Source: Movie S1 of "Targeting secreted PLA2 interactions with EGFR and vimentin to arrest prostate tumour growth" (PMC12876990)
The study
The authors work with human prostate cancer cell lines, mouse tumour models and purified proteins, and ask how the secreted enzyme hGIIA acts on and inside tumour cells, and what cyclic peptides derived from its structure do to it.

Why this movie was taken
It is part of the description of hGIIA inside living, untreated (no peptide) cells. PC-3 cells were transfected with vimentin-EGFP (green, the intermediate filament protein vimentin) and incubated for 24 hours with 200 ng/mL purified hGIIA labelled with Alexa Fluor 568 (red spots, called hGIIA-positive vesicles when inside the cell). Single panel, one cell, live confocal imaging at 37 °C. For analysis, spots were sorted by green intensity into vimentin-positive (red) and vimentin-negative (yellow); the first and last frames show no yellow. Movie S2 uses the same labels in an LNCaP cell, so the cell line is not fully certain. 300 frames, no printed clock; the text gives about two minutes for this experiment. Scale bar 10 µm.

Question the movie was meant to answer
How do hGIIA spots move and how large are they, and does either depend on whether they are associated with vimentin?

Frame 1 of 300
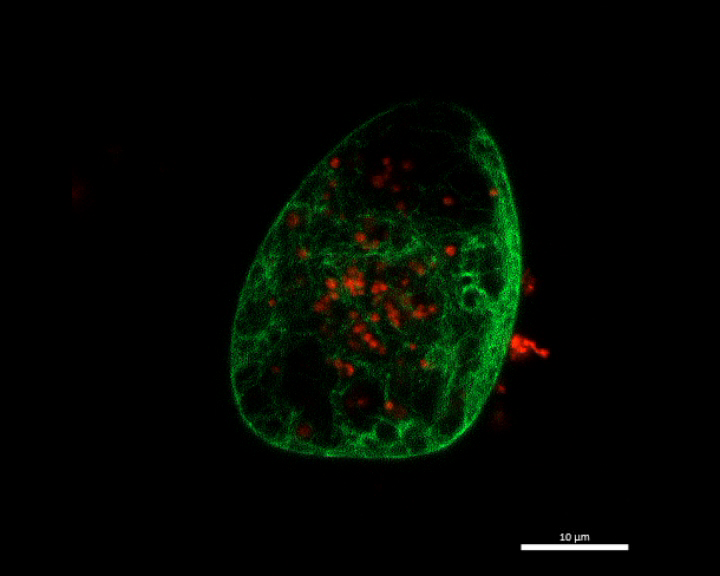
The PC-3 cell has taken up hGIIA during its 24-hour incubation and now holds it in discrete compartments within a vimentin network. hGIIA is a secreted phospholipase; other work reports that it enters these cells through caveolae and then binds vimentin (PMC13222947), so the filaments could be a binding partner, a scaffold or simply an obstacle. Endocytic vesicles normally move along microtubules by dynein and kinesin, while intermediate filaments have no polarity for motors to follow and can restrain vesicles, as vimentin does caveolin-1 vesicles in other cells (PMC7650580). The movie tests whether vimentin association changes the vesicles' motion or size.

Vimentin-EGFP forms a thick bundle along one flank, a thin layer beneath the rest of the cell edge and a looser inner mesh. It also rings rounded, unlabelled spaces, probably vacuoles or lipid droplets caged by filaments. Most hGIIA sits as spots of roughly 1 µm or less, crowded and partly clumped in the cell centre where the mesh runs, with fewer in the vimentin-poor upper region. Such gathering would suit late endosomes or lysosomes near the microtubule-organizing centre, but no marker confirms it. Spots overlying filaments need not be bound to them. Outside the bundled flank, bright irregular hGIIA clumps probably represent surface-attached or aggregated protein not internalized. Motion cannot be judged yet.

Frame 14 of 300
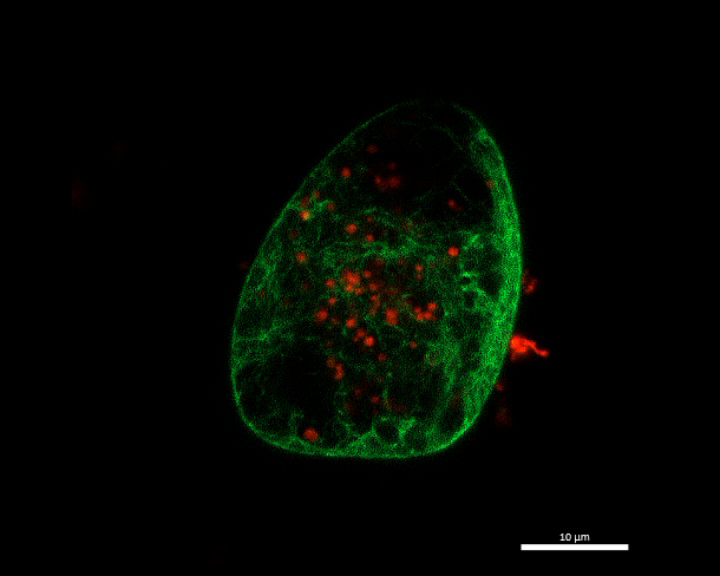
The cell holds its vimentin scaffold nearly still while hGIIA compartments shift within it, mostly by jostling in place. If the whole movie lasts about two minutes, this interval is roughly 5 s. The central clusters loosen and regroup, and one elongated row becomes more compact, yet the spots stay in the same neighbourhood, as expected of tethered or crowded vesicles. A spot beside the rounded spaces makes a short, reversible excursion: it moves about 0.9 µm toward them within some 2 s and then drifts roughly halfway back, as a vesicle on an elastic tether or with opposing motors might. Another, near the upper left margin, appears to wait, shift inward by about 1.4 µm within roughly a second, and then pause; if it is the same spot, this suggests a brief microtubule-motor run, though no microtubules are labelled.

Near the left edge, a spot comes to overlie a vimentin strand, which could be contact or chance overlap. The inner vimentin ring becomes less complete, through remodelling or tilting out of the optical section. Spots that fade or brighten have probably changed depth. The external clump keeps its place, so stage drift does not explain the motion.

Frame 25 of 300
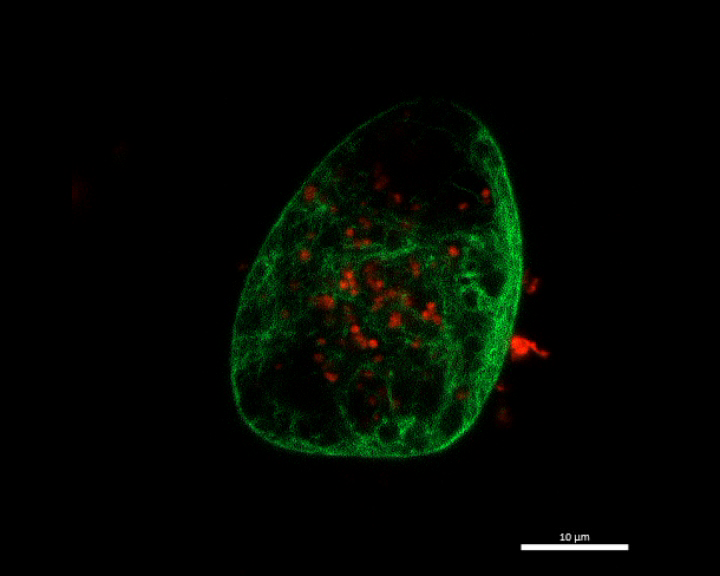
The hGIIA compartments keep two modes of motion, and most remain confined. Over roughly 4 s, if the movie lasts two minutes, the central groups rearrange within a micrometre or so, and the spot beside the rounded spaces settles within about 0.3 µm of where the movie began, completing its return. Faster motion shows in the vimentin-poor upper region: a spot appears to jump about 2 µm toward the bundled flank in under a second, and two spots then linger near the bundle's inner edge. That speed would suit a microtubule motor with the filaments acting as a boundary, but a faint spot was already there, so identities are uncertain.

The overlap with a vimentin strand near the left edge does not last: that spot dims while a larger one brightens closer to the margin. This favours brief contact or chance overlap over firm binding, unless the spot simply changed depth. A large spot near the lower edge fades almost in place, probably leaving the focal plane. The vimentin scaffold stays put overall, though one central strand becomes better defined.

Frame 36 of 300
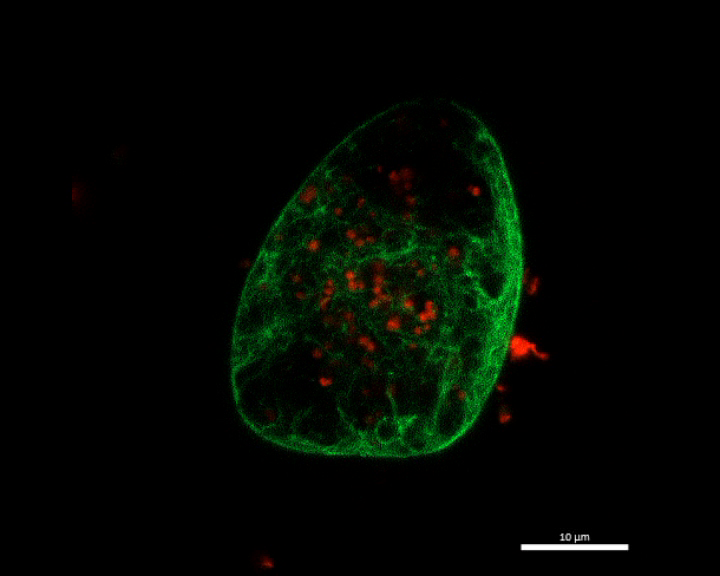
The hGIIA compartments continue to mix confinement with short, reversible excursions, and vimentin contact again looks brief. In the vimentin-poor upper region, the spot at the bundle's inner edge holds there for about the first half of this roughly 4 s interval, then shifts about 1 µm back inward within some 1 s and pauses. Its return argues against firm capture by the bundle and would fit a switch between opposing microtubule motors, though free wandering is possible. Nearby, a loose group drifts about 2 µm toward the bundled flank more gradually, perhaps carried together by cytoplasmic flow or a shared track.

Left of centre, one spot moves nearly 2 µm inward through the mesh, stalls and slips partway back, so the mesh does not block all transport. Other central spots regroup locally, and the one beside the rounded spaces stays put.

A small vimentin ring there loses definition, by remodelling or tilting. Outside, hGIIA spots brighten, either as free aggregates or inside an untransfected neighbour.

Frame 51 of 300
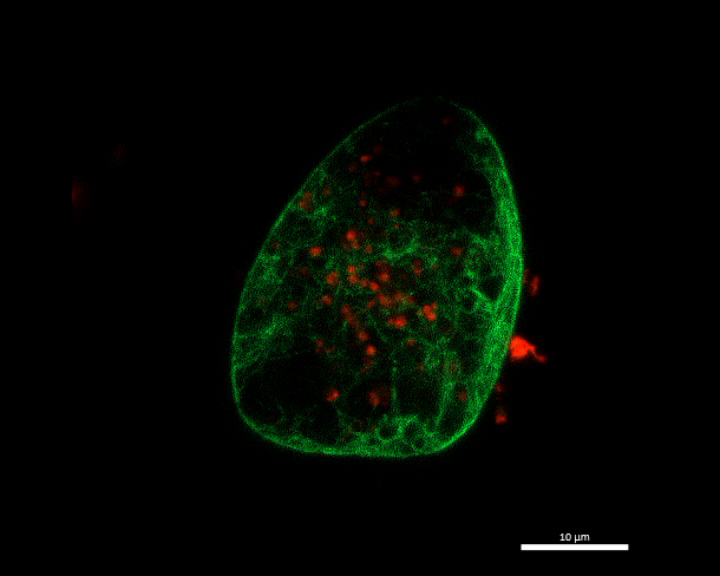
The cell again shows both modes of hGIIA motion. In the vimentin-poor upper region, the spot near the bundle holds for about 2 s, steps almost 2 µm inward within roughly a second, and then pauses for the rest of the interval. This stop-and-go suits a short motor run between tethered periods. The group that had drifted together there now spreads into separate, dimmer spots, which argues against one fused compartment and suggests loosely gathered vesicles, some leaving the focal plane.

In the meshwork, clusters mostly reshape in place, while several spots below the centre line up in a row, perhaps along a shared track. Lower left, one spot creeps only about 1.3 µm despite sparse vimentin around it, so little vimentin does not guarantee fast transport.

More vimentin-ringed spaces come into view at the lower edge, through slight tilting or vacuole movement. Outside, one hGIIA spot slips out of view, favouring a free aggregate over uptake by a neighbour.

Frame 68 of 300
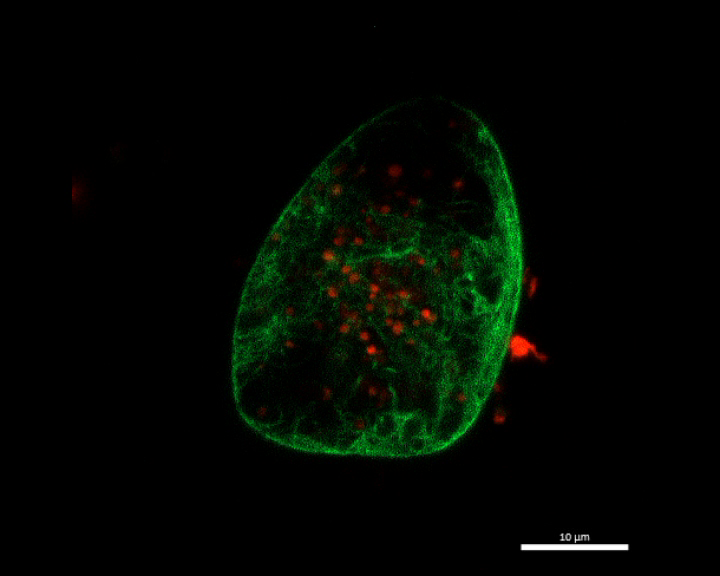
The inner vimentin network is more mobile here than my early notes suggested. Over roughly 7 s, the central ring flattens into a longer, sharper strand, and below the centre a straight strand gives way to short curved pieces. A thin filament in the upper, vimentin-poor region appears, bends and partly slips from view. The flank bundle and external clump hold still, so the whole cell is not shifting. Flexing and tilting through the focal plane are likelier than rapid assembly, perhaps with forces from motors or moving organelles.

The hGIIA compartments still differ in mobility. Left of centre, one spot creeps about 2 µm inward over several seconds and comes to overlie the mesh, as a dragged or hindered vesicle might. Near the bundle, a spot drops back, lingers, then blurs and fades; about half a second later a sharp spot shows about 3 µm closer to the cell tip for less than a second, before a blurred one lies about 1 µm back. Because the first spot leaves focus, a second vesicle passing through the section explains this as well as a fast motor run. The central clusters mostly rearrange locally. Above them, a loose group gives way to a rounder, brighter spot, through clustering or refocusing; fusion is not shown.

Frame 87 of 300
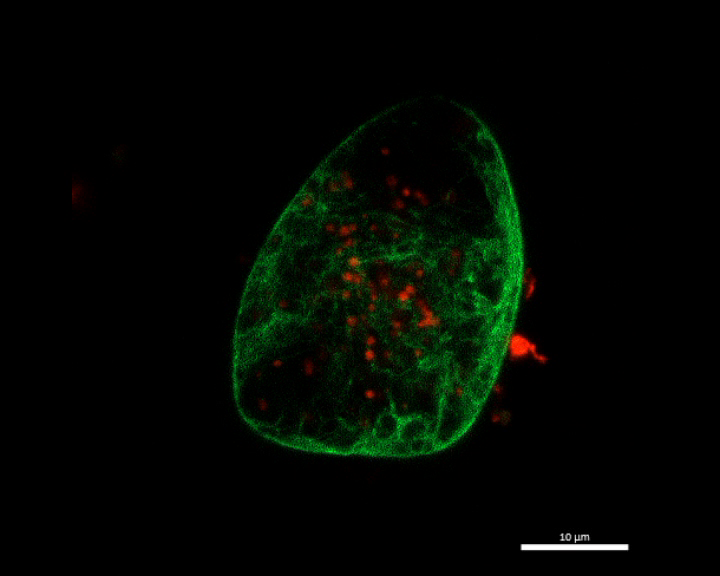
The cell moves some hGIIA compartments slowly through its meshwork while others run fast where vimentin is sparse. Left of centre, the spot that had crept inward keeps going almost steadily, covering about 2.4 µm in roughly 7 to 8 s, until it closes on two nearly stationary neighbours beside the end of the central vimentin strand. That slow, directed motion suits motor pulling against drag, or being carried by the mesh. Below it, two spots hold about 1.3 µm apart while shifting little, as if tethered together.

In the vimentin-poor upper region, small bright spots appear in line and seem to shift over 2 µm within about a second, though identities are uncertain. The larger round spot among them drifts only about 1 µm, so local vimentin alone does not set speed.

The central strand briefly opens into a narrow loop and closes again, supporting flexing or tilting over assembly. To its lower right, one cluster becomes a branched chain late on, through vesicle alignment or a tubular compartment; fusion is not shown.

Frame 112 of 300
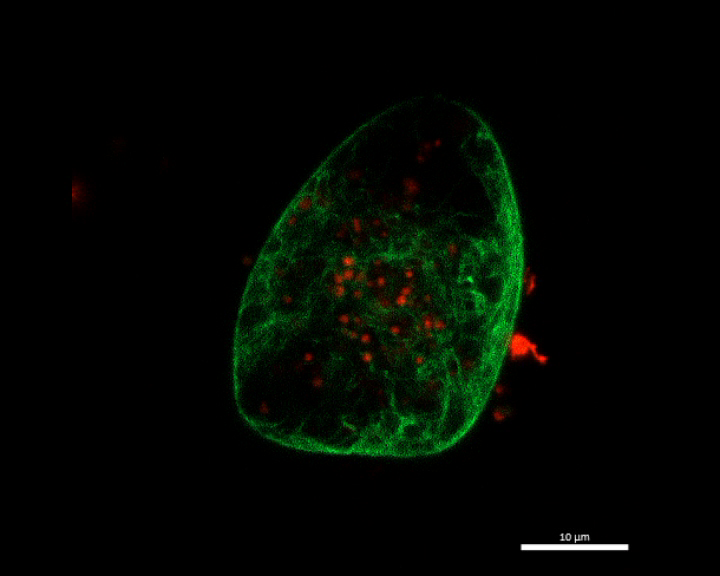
The cell keeps its central hGIIA compartments local but reshuffles them, and the branched chain right of centre resolves within about 2 to 3 s into separate round spots that stay put for the rest of this roughly 10 s interval. That favours closely packed vesicles over the tubule I raised earlier, although a tubule breaking up could look similar. Beside the central strand's end, the group that the creeping spot had joined stays anchored while spots below it form a curved chain, as if directed transport had given way to tethering. The vertical pair below loosens only from about 1.3 to 1.8 µm.

In the vimentin-poor upper region, a loose group lingers; then, within about 2 s, small spots appear in line toward the cell tip. This hints at a shared microtubule track, though refocusing could contribute.

The vimentin rings at the lower edge open and give way to mesh, and lower-left hGIIA spots fade and return. Both fit movement through the focal plane better than filament breakdown or vesicle loss.

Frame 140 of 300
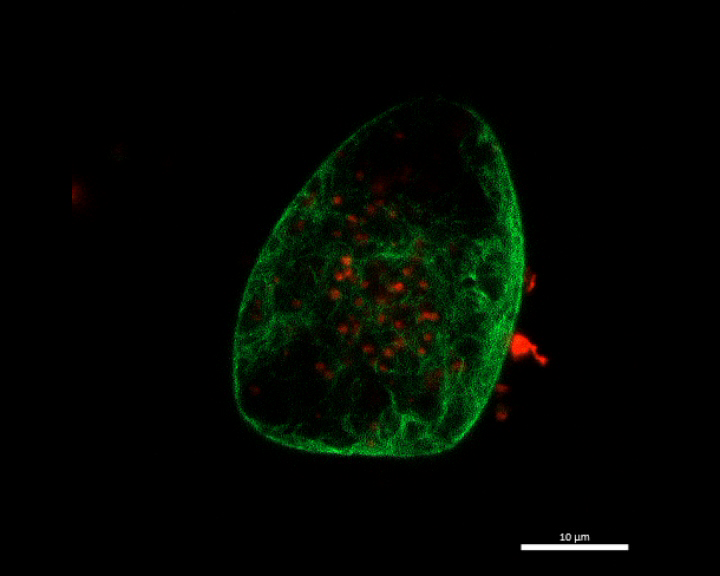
The hGIIA compartments meet and part repeatedly without clearly merging. Right of centre, two spots about 1 µm apart press together for roughly 4 s of this 11 s interval, then show side by side again. This suits brief tethering, although overlap at different depths could look the same. Lower left, two fading spots return about 1 µm apart, down from about 2.5 µm, and remain close; if they are the same pair, they gathered where vimentin is sparse.

Transport continues slowly near the upper left margin, where one spot creeps about 1.4 µm inward with a pause, as a hindered motor cargo might. The row near the tip disperses, so my shared-track idea gains no support.

Vimentin may still restrain some vesicles. Near the lower part of the flank bundle, a spot lies within a filament loop and stays within about 0.5 µm even as the loop loses definition. Caging or binding would fit, but the group beside the central strand is equally still, so crowding or other tethers remain possible.

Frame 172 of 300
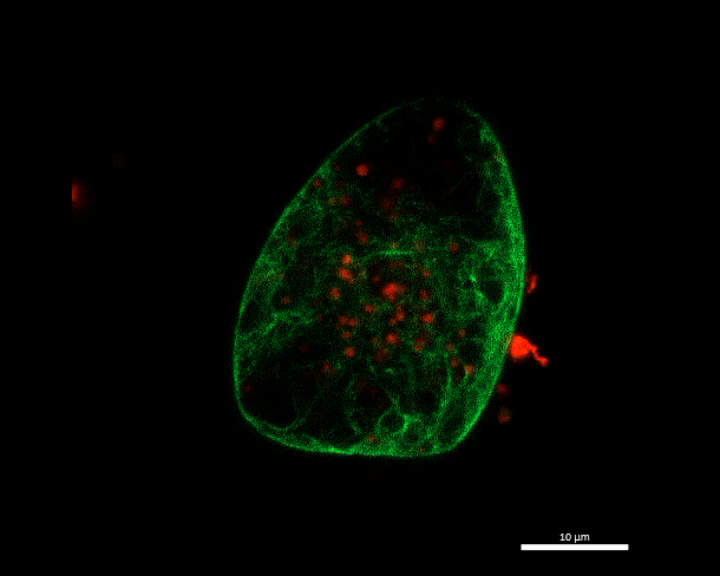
The cell keeps hGIIA compartments tethered for seconds at a time, but some of these arrangements give way. The group beside the central vimentin strand stays anchored through this interval of about 13 s, while below the strand several spots draw into one compact, brighter clump in the last 5 s or so. Crowding on a shared tether or overlap in depth would explain this; fusion is not shown.

The spot in the filament loop by the flank bundle holds alone for about 6 to 7 s. Then a neighbour that had lain across the loop's filament comes up against that filament and, over about 2 s, appears beside it inside a widening loop. By the end two spots lie about 1.4 µm apart, one overlying the filament itself. A flexible cage that lets vesicles past would fit, as would a vesicle slipping over the filament at another depth. The lower-left pair fails to last. Another spot between the strand and bundle stays within about 0.3 µm for some 8 s, so local restraint remains plausible.

Two spots come into view near the vimentin-poor tip within about 2 s, by transport or refocusing. At the lower edge, vimentin rings reappear around rounded spaces, supporting tilting over filament breakdown.

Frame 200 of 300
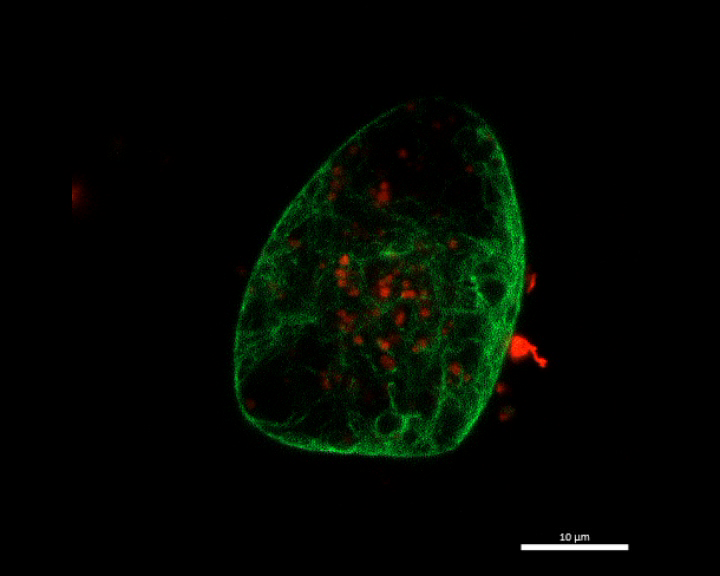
The cell's hGIIA compartments gather and part without losing their separate identities. Over roughly 11 s, the compact clump below the central vimentin strand loosens within about 2 s and then resolves into neighbouring spots that keep rearranging. This supports crowding or depth overlap over lasting fusion.

Anchoring is selective. Beside the strand's end, two spots stay within about 0.5 µm while the one below them creeps nearly 2 µm inward, so adjacent vesicles apparently differ in tethering or motor engagement. In the vimentin-poor upper region, a bright spot shifts about 1.5 µm toward the tip in roughly 2 s, if it is the same spot, then stalls beside dimmer ones. That group turns from an oblique row to an upright stack in about 2 s, so restraint and clustering also occur where vimentin is sparse.

The central strand shortens to a patch while a straight filament sharpens near the flank. The bundle stays put, so flexing through the focal plane remains likelier than filament turnover.

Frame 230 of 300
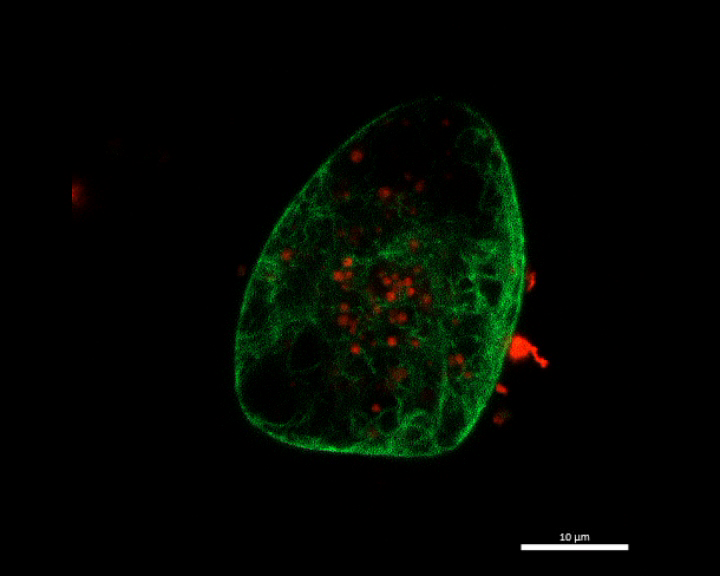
The cell keeps its hGIIA compartments crowded but separate. Below the central vimentin strand, the overlapping spots resolve over the first half of this roughly 12 s interval into a cluster of small round ones that jostle within about 3 µm. This further supports crowding over fusion. The cluster seems to lie in a vimentin-poor pocket bordered by mesh, which refines my first note: here filaments may enclose the group rather than bind each vesicle. Beside it, the pair at the strand's end stays anchored.

Elsewhere, restraint is temporary. The stack in the vimentin-poor upper region holds for about 8 s, then separates within about 2 s. Lower in the mesh, a spot creeps about 1.4 µm toward the lower edge in 4 s, then stalls and blurs, probably as it leaves focus. Near the flank, a spot holds for 6 s and then vanishes, likely by a depth change.

A vimentin-rimmed space appears at lower left as the nearby filament band loses definition, through tilting or vacuole movement.

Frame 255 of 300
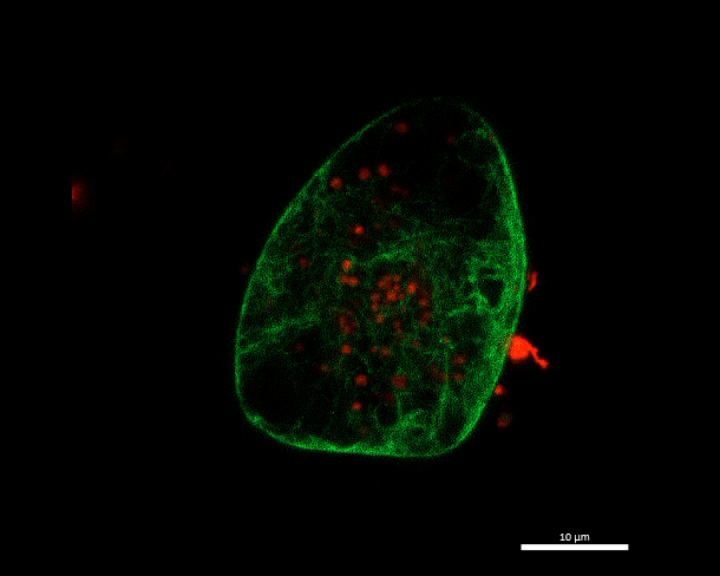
The hGIIA compartments stay individually distinct over this roughly 10 s interval, with tethering and slow transport side by side. The cluster in the vimentin-poor central pocket keeps reshuffling but does not disperse, and the anchored spots beside the central strand's end stay within about 0.5 µm. Near the left margin, one spot creeps inward about 1.7 µm while dimming, as a hindered cargo leaving focus might. Low in the mesh, another holds, then shifts about 1.8 µm sideways over the last 5 s.

In the vimentin-poor upper region, three spots hold in a row about 2 µm apart for some 3 to 4 s, until the one nearest the margin steps about 1.4 µm back toward the mesh within about 2 s. Such a late, single departure suggests vesicles engage motors independently even in a shared group.

At lower left, the vimentin rim fades and the filament band sharpens again in the last few seconds. This reversal supports tilting through the focal plane over lasting remodelling.

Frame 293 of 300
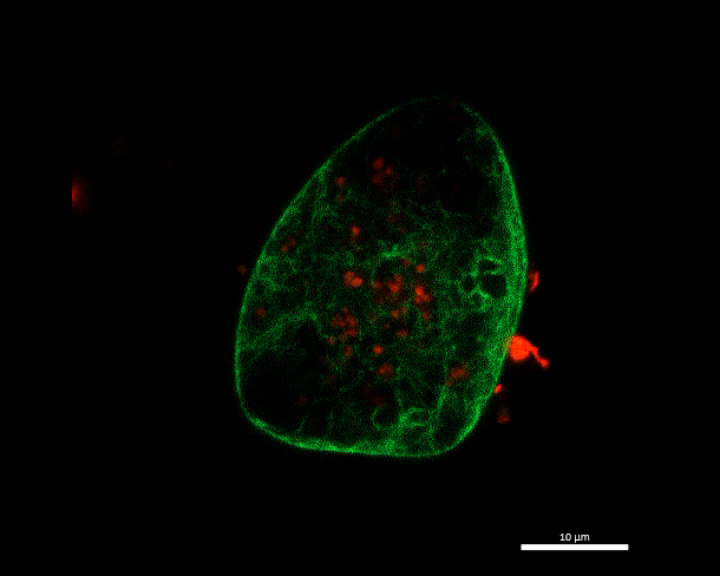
The cell keeps its hGIIA compartments clustered, but cluster membership changes even beside the anchored spots. Over roughly 15 s, the upper spot at the central vimentin strand's end holds at first, then moves about 0.9 µm onto the neighbouring pair within some 2 to 3 s. Separate spots show again soon after, then only two remain distinct, so overlap or a depth change is likelier than fusion.

In the central pocket, spots briefly lie mainly around a dark, vimentin-bordered space before refilling its middle. This supports enclosure by filaments, perhaps with vesicles against a rounded organelle. Low in the mesh, one spot holds for about 10 s, then creeps about 1 µm inward, as a tethered cargo engaging a motor might.

The vimentin-poor upper row becomes a loose group and then a tight cluster, so gathering again does not require dense vimentin. At lower left, the filament band bends around a dark space while the flank bundle stays put, showing local flexing or tilting. These associations alone do not establish vimentin binding or vimentin-dependent speed.

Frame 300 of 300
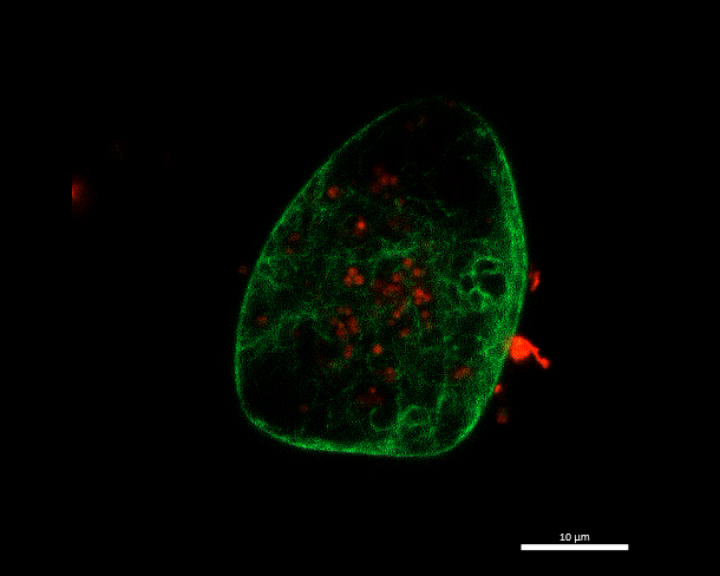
The cell ends the movie with its hGIIA compartments still separate and locally restrained. Over these last 3 s or so, the group beside the central vimentin strand, which had shown only two distinct spots, resolves into three that hold their positions. This strengthens overlap or a depth change over fusion. Right of centre, small spots form a short oblique row near a thin vimentin strand, by shared tethering or chance.

In the vimentin-poor upper region, the spot nearest the margin stays put, then appears about 1 µm lower in under half a second and pauses. A short motor run would fit, but a dimmer spot already lay below it, so one may have brightened as the other faded. Near the tip and lower edge, faint spots appear within a second or so, probably refocusing.

Overall, this cell shows confinement, creeping and brief steps in both vimentin-rich and vimentin-poor areas, but not equally: tracked over the whole movie, spots on the densest vimentin typically move about 0.3 µm in 2 s and those on the sparsest about 0.5 µm. Filament restraint would explain this, though it is a correlation; spot size shows no matching difference.

